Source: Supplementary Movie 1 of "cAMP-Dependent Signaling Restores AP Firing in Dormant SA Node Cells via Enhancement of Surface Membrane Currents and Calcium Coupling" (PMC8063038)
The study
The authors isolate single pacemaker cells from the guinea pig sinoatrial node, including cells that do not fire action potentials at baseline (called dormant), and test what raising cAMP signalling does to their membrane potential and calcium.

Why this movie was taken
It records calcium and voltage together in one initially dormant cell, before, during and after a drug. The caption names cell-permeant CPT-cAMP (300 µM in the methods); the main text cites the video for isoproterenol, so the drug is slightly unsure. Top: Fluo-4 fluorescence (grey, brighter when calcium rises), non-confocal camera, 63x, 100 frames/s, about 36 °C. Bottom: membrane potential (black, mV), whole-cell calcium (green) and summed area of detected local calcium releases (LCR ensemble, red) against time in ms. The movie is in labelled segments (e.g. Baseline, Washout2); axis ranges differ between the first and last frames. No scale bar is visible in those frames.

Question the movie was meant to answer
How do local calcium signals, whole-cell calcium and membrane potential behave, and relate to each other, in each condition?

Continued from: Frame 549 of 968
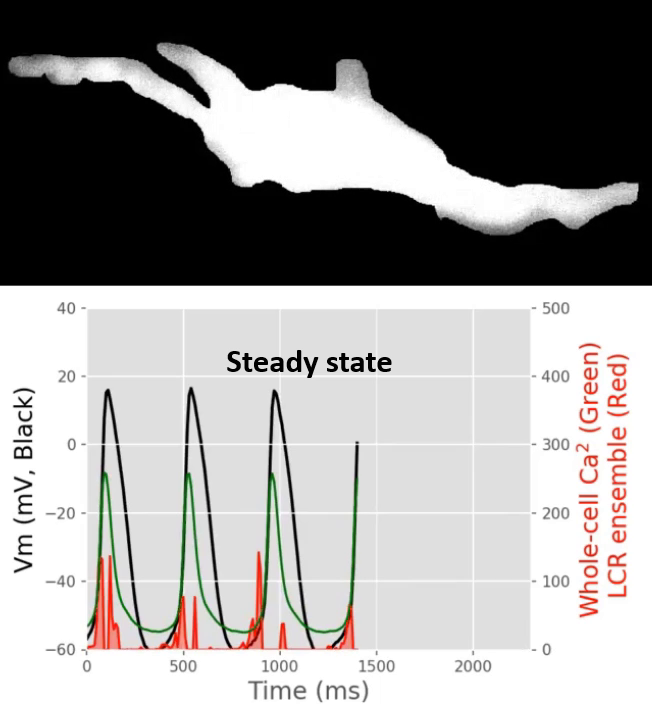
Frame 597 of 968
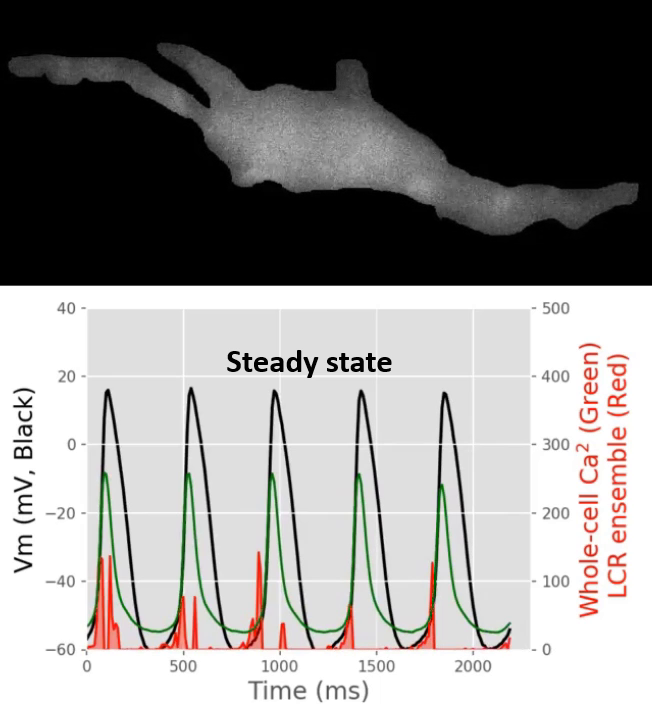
The cell keeps its drug-supported rhythm while its calcium release varies from beat to beat. The fourth and fifth action potentials peak near +15 mV at about 1420 and 1850 ms. The fourth interval is roughly 450 ms, against 430 ms for the others, and follows the weakest prethreshold burst. A 20 ms delay fits weaker exchanger support, but one beat cannot establish cause.

Before the fifth beat, a burst more than double the previous one spreads through the body and its lower edge while the processes stay dim. The calcium transient that follows is nonetheless about 7% smaller. Larger early release may partly deplete the store, though cycle variation is possible.

Neither beat produces the post-peak LCR spike, so that spike is not needed for firing. A sixth depolarization has reached about -54 mV. This time the middle of the body releases first, about 320 ms after the upstroke, and foci at the junction with the long process and within it follow. In the earlier diastoles the end of the body toward the long process led or shared the lead, so the leading site is usually the same but can change, while the delay to first release stays nearly constant.

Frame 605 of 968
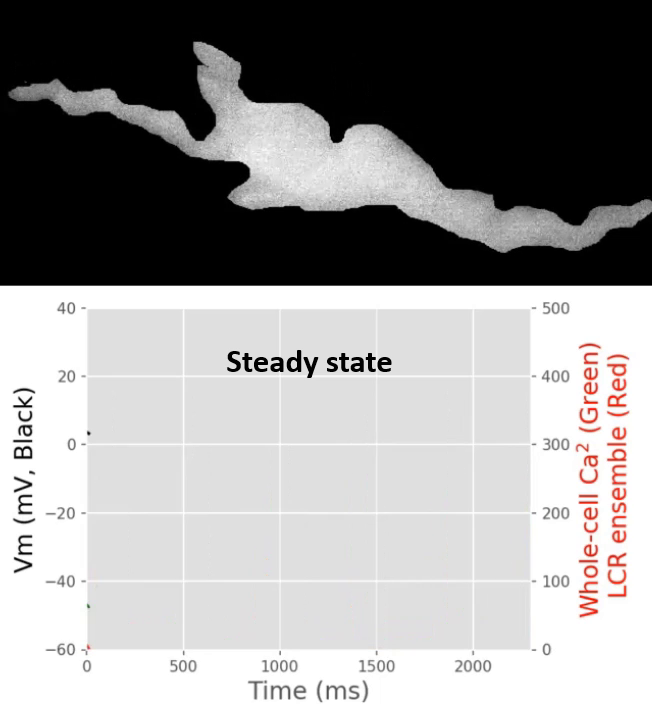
The drug-treated cell fires its sixth action potential on time. Voltage climbs from about -54 mV to -7 mV in roughly 65 ms and crests near +15 mV as the trace ends, about 435 ms after the fifth beat. An LCR burst of about 100 accompanies the upstroke. Whole-cell calcium peaks near 240 about 20 ms before the trace ends and is already falling as voltage crests, like the beat before. The early foci give way to Fluo-4 brightening across the body and processes, consistent with local releases merging as L-type current triggers release cell-wide. Firing is therefore undiminished at the end of this record.

The record then cuts to a new segment. Voltage starts near +3 mV, so the cell is in another action potential and still active. Calcium is only about 65, a little over half its level at the same voltage during the previous segment's repolarization. A smaller transient from weakening cAMP drive is possible, but dye loss or rescaling could also explain it. The label still reads Steady state, but labels have lagged before, so whether washout has begun is unknown.

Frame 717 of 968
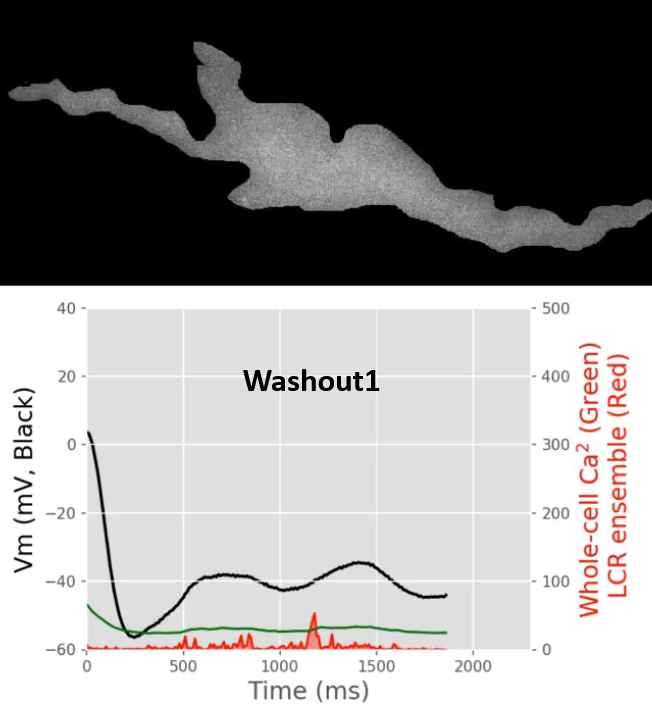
The cell loses its rhythm as the drug washes out: it repolarizes from one more action potential to about -56 mV, then fails twice to fire. The washout label confirms that the last cut left steady state. Voltage left its opening +3 mV slowly at first, as it does near a crest, so this action potential probably overshot less than the +15 mV under drug. It climbs to about -38 mV near 700 ms, sags to -43, reaches -35 mV near 1410 ms and falls back to about -45. These are subthreshold oscillations around the dormant resting level, probably as L-type current no longer outweighs potassium current. The shallow troughs would restore few inactivated calcium channels.

LCRs persist but stay small and scattered, while whole-cell calcium ripples closely with voltage, in the processes as well as the body, and Fluo-4 shows no cell-wide transient. Calcium entry that follows voltage would do this. The largest burst, about 50 near 1180 ms, is a single strong focus on the body's edge, at or near the site that recurred during the transition, and it begins after voltage has turned upward. It may add exchanger current to that larger swing, but a smaller burst near 840 ms does not prevent decline. Fading cAMP/PKA drive probably weakens both store release and membrane currents; one site can still release strongly, but it no longer recruits the rest of the cell.

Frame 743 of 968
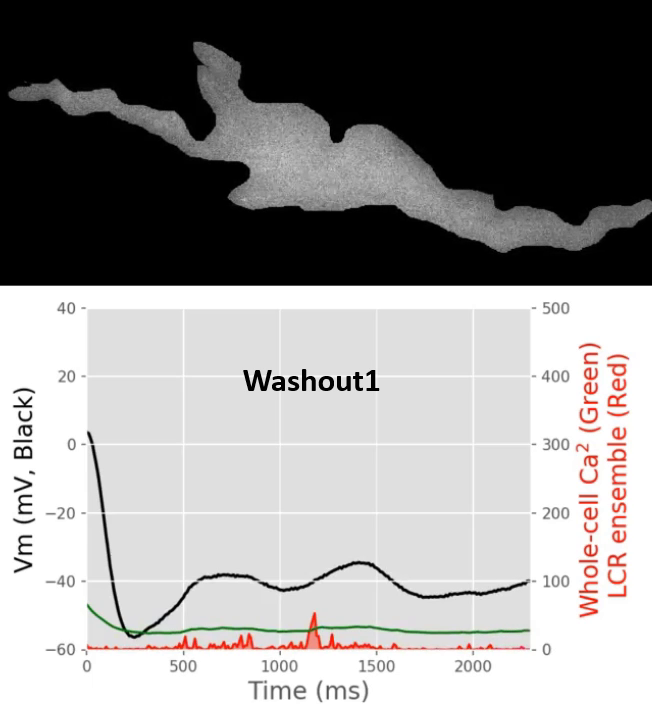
The cell stays subthreshold as the drug washes out, and its oscillation is losing momentum. After the trough near -45 mV, voltage gains only about 1 to 1.5 mV over some 300 ms, then creeps to about -40 mV by 2290 ms. This third climb, at roughly 15 mV/s, is slower than the previous swing's 20 or so, and well below the roughly 70 mV/s of the last full diastolic climb during the transition.

Only a few tiny LCR blips, the clearest near 1975 and 2085 ms, appear in this stretch. The later one coincides with a weak, brief focus in the lower part of the body, so the store can still release locally, but the event does not spread. The drift therefore probably comes from a small imbalance of membrane currents, such as slow potassium-current decay or L-type window current, with little release-driven exchanger support. Whole-cell Fluo-4 rises by about 4% alongside voltage, which fits modest calcium entry. The slower climb without a burst is consistent with the 1180 ms burst having aided the earlier swing, though the pairing could be chance. The trace has reached the axis end, so whether the cell settles at its dormant -35 mV remains open.

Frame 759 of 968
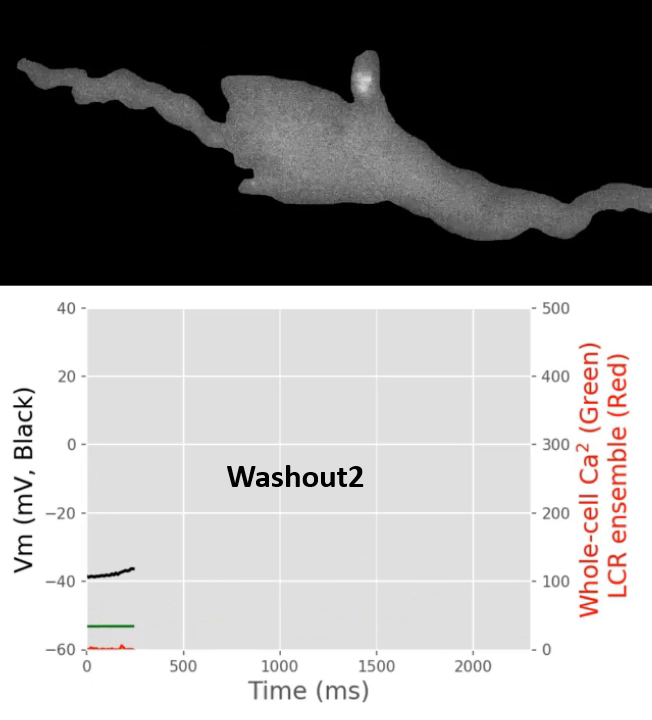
The cell now sits near its dormant voltage later in washout, with no action potential and no deep repolarization in this short stretch. The record has cut to Washout2, so the end of the last slow climb was not shown. Membrane potential creeps from about -39 to -36 mV in 240 ms, fastest in the last 100 ms, close to the baseline -35. Inward and outward currents are probably nearly balanced again, though another subthreshold swing is equally possible.

Whole-cell calcium is flat and the LCR ensemble is near zero. Its one tiny blip, near 180 ms, falls within the faster drift but is too small to credit with causing it. A bright Fluo-4 focus in the short side process persists throughout, unlike a typical brief LCR, so a sustained local calcium elevation, trapped dye or cell debris is likelier. Calcium reads slightly higher than before the cut, but this focus or the changed outline could explain that.

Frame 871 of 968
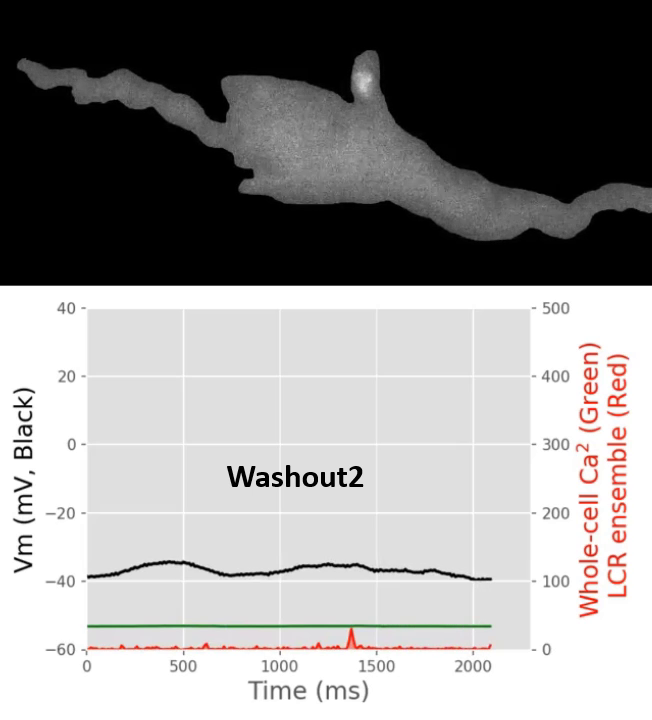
The cell remains unable to fire and makes only small subthreshold oscillations around its dormant potential. The earlier creep proves to be one of these swings: voltage crests near -34.5 mV at about 430 ms, sags to -38, reaches a flatter crest near -35 between 1200 and 1400 ms, then sinks to about -39.5. These 3 to 5 mV swings are about half the largest washout swing, yet exceed baseline's sub-1 mV drift, so dormancy is not exactly restored. Residual L-type current working against slow potassium current could produce them, too weakly to regenerate.

Local release and voltage now look uncoupled, but whole-cell calcium does not. Fluo-4 rises and falls by about 4% with each swing, in the processes as well as the body, although the plotted trace looks flat on its coarse axis. Voltage-dependent calcium entry, perhaps L-type window current, would produce this without bursts from the store. The first crest forms with only tiny LCR blips. The one clear LCR burst, about 30 near 1370 ms, is a focus some 40% above its surroundings on the body's edge beside the short side process; it comes after the second rise and is followed by decline. This weakens my suggestion that the 1180 ms burst aided its swing. The side-process focus persists over 2 s, further favouring trapped dye or debris over an LCR.

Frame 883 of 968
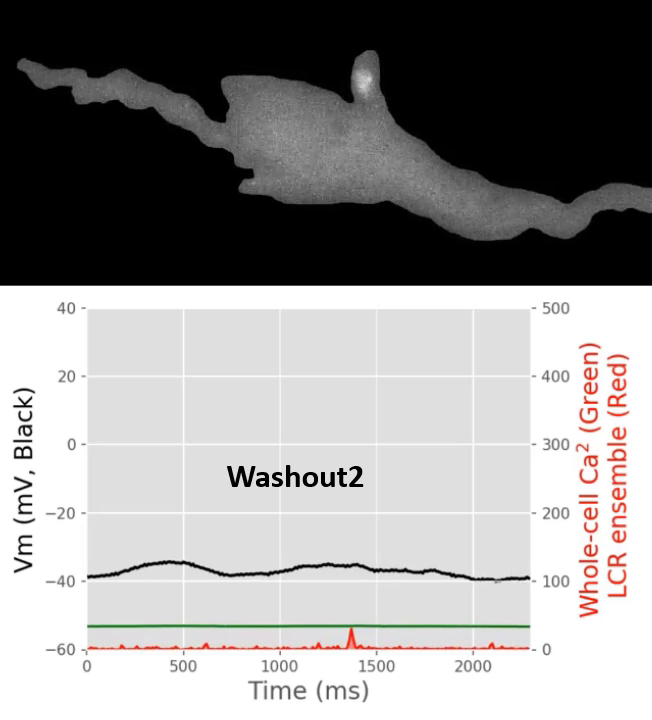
The cell stays silent as this washout record reaches the end of its axis, with its membrane nearly at a standstill. Voltage flattens at about -39.5 mV near 2100 ms and then rises by only about 0.3 mV by 2290 ms, so inward and outward currents are again almost balanced. That potential is probably too shallow to open many HCN channels or restore enough calcium-channel availability for an upstroke.

One tiny LCR blip, under 10 near 2100 ms, falls at the bottom of this trough and matches a faint focus at the end of the body. It is no larger than earlier blips with no clear voltage effect, so the slight turn needs no release to explain it. Whole-cell Fluo-4 sits at its lowest level of this segment, as voltage does, so global calcium still follows the membrane closely. The side-process focus is unchanged.

The last fall, from -35 to about -39.5 mV, was at least as large as the one before, so the swings are not yet dying away. The cell still wavers a few millivolts below its baseline potential, without regaining baseline's steadiness.

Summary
Pacemaker firing needs membrane currents and store calcium release to reinforce each other: LCRs feed inward sodium-calcium exchange current, L-type channels fire the action potential, and SERCA refills the store.

At baseline (about 3 s), this cell sat near -35.5 mV without firing, with very little LCR activity. In Transition1 it fired two beats about 900 ms apart (peaks near 705 and 1600 ms), swinging between about +11 and -53 mV as LCRs recurred in diastole and each climb quickened. In Transition2 the cycle shortened to about 565 ms, almost entirely by shortening diastole. At steady state the cell fired six beats, every 430 to 450 ms, peaking near +16 mV and repolarizing below -60 mV. Whole-cell calcium peaks grew in step, from about 70 to 170 to 250, if the scale is comparable across cuts. These changes fit cAMP/PKA strengthening both release and membrane currents.

During washout one action potential ended, then swings to about -38 mV (700 ms) and -35 mV (1410 ms) failed to fire. In Washout2 voltage wandered between about -34.5 and -39.5 mV through 2290 ms, and whole-cell Fluo-4 followed it by a few percent.

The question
The movie answers this partly. It clearly shows the conditions: silence with minimal LCRs (frames 113, 181), firing with diastolic LCRs and cell-wide transients (229 to 467), faster firing with larger transients at steady state (493 to 605), and failure with small, scattered LCRs (717 to 883). During firing, LCRs usually grow before the upstroke, then merge into a transient that peaks 10 to 25 ms before voltage. During washout, LCRs and voltage are poorly coupled, but whole-cell calcium still rises and falls with voltage, so calcium entry probably continues while local release fails to build.

Cause is not shown. LCR area predicts timing poorly, triggered release may be counted as LCRs, and coarse axes or non-confocal imaging may hide small events. This is one cell, cut between segments, and the drug is uncertain.

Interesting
1. The dormant cell rests depolarized, while every firing cycle repolarizes to -53 mV or lower. Dormancy may partly reflect inactivated calcium channels and closed HCN channels, with drug-enhanced potassium current helping to restore them. Dormant mouse cells resting near -30 or -70 mV did fire when injected current brought them into the diastolic range (PMC8997967). Confidence is moderate, because the onset of firing was cut. Test: inject hyperpolarizing current in guinea pig cells without drug, and block delayed-rectifier current with drug present.

2. Washout leaves swings of several millivolts that baseline lacked, some with almost no detected LCRs. Fluo-4 follows them by about 0.8% per millivolt, throughout the cell. L-type and potassium currents may oscillate without much release, while residual cAMP signalling persists. I am confident of the swings and of the calcium that follows them, less so of the mechanism. Test: record a longer washout, adding ryanodine or low-dose nifedipine.

3. Release has preferred places and a steady delay. One edge of the body released late in all three Transition1 diastoles, and strong foci on that edge appeared again in Transition2 and both washouts. At steady state, the first focus appeared about 310 to 325 ms after the preceding upstroke in all five diastoles, at or with the body end toward the long process in four. In firing guinea pig cells this LCR period averages about 321 ms (PMC5612473). A clock set by store refilling could explain the delay, while membrane currents limit the effect of burst size: a less-than-half-sized burst preceded a beat only about 20 ms late. Confidence is moderate, from few beats, 33 ms sampling and outlines that change between segments. Test: fast confocal imaging over hundreds of beats, relating site, delay, release amount and interval, with HCN current blocked or intact.

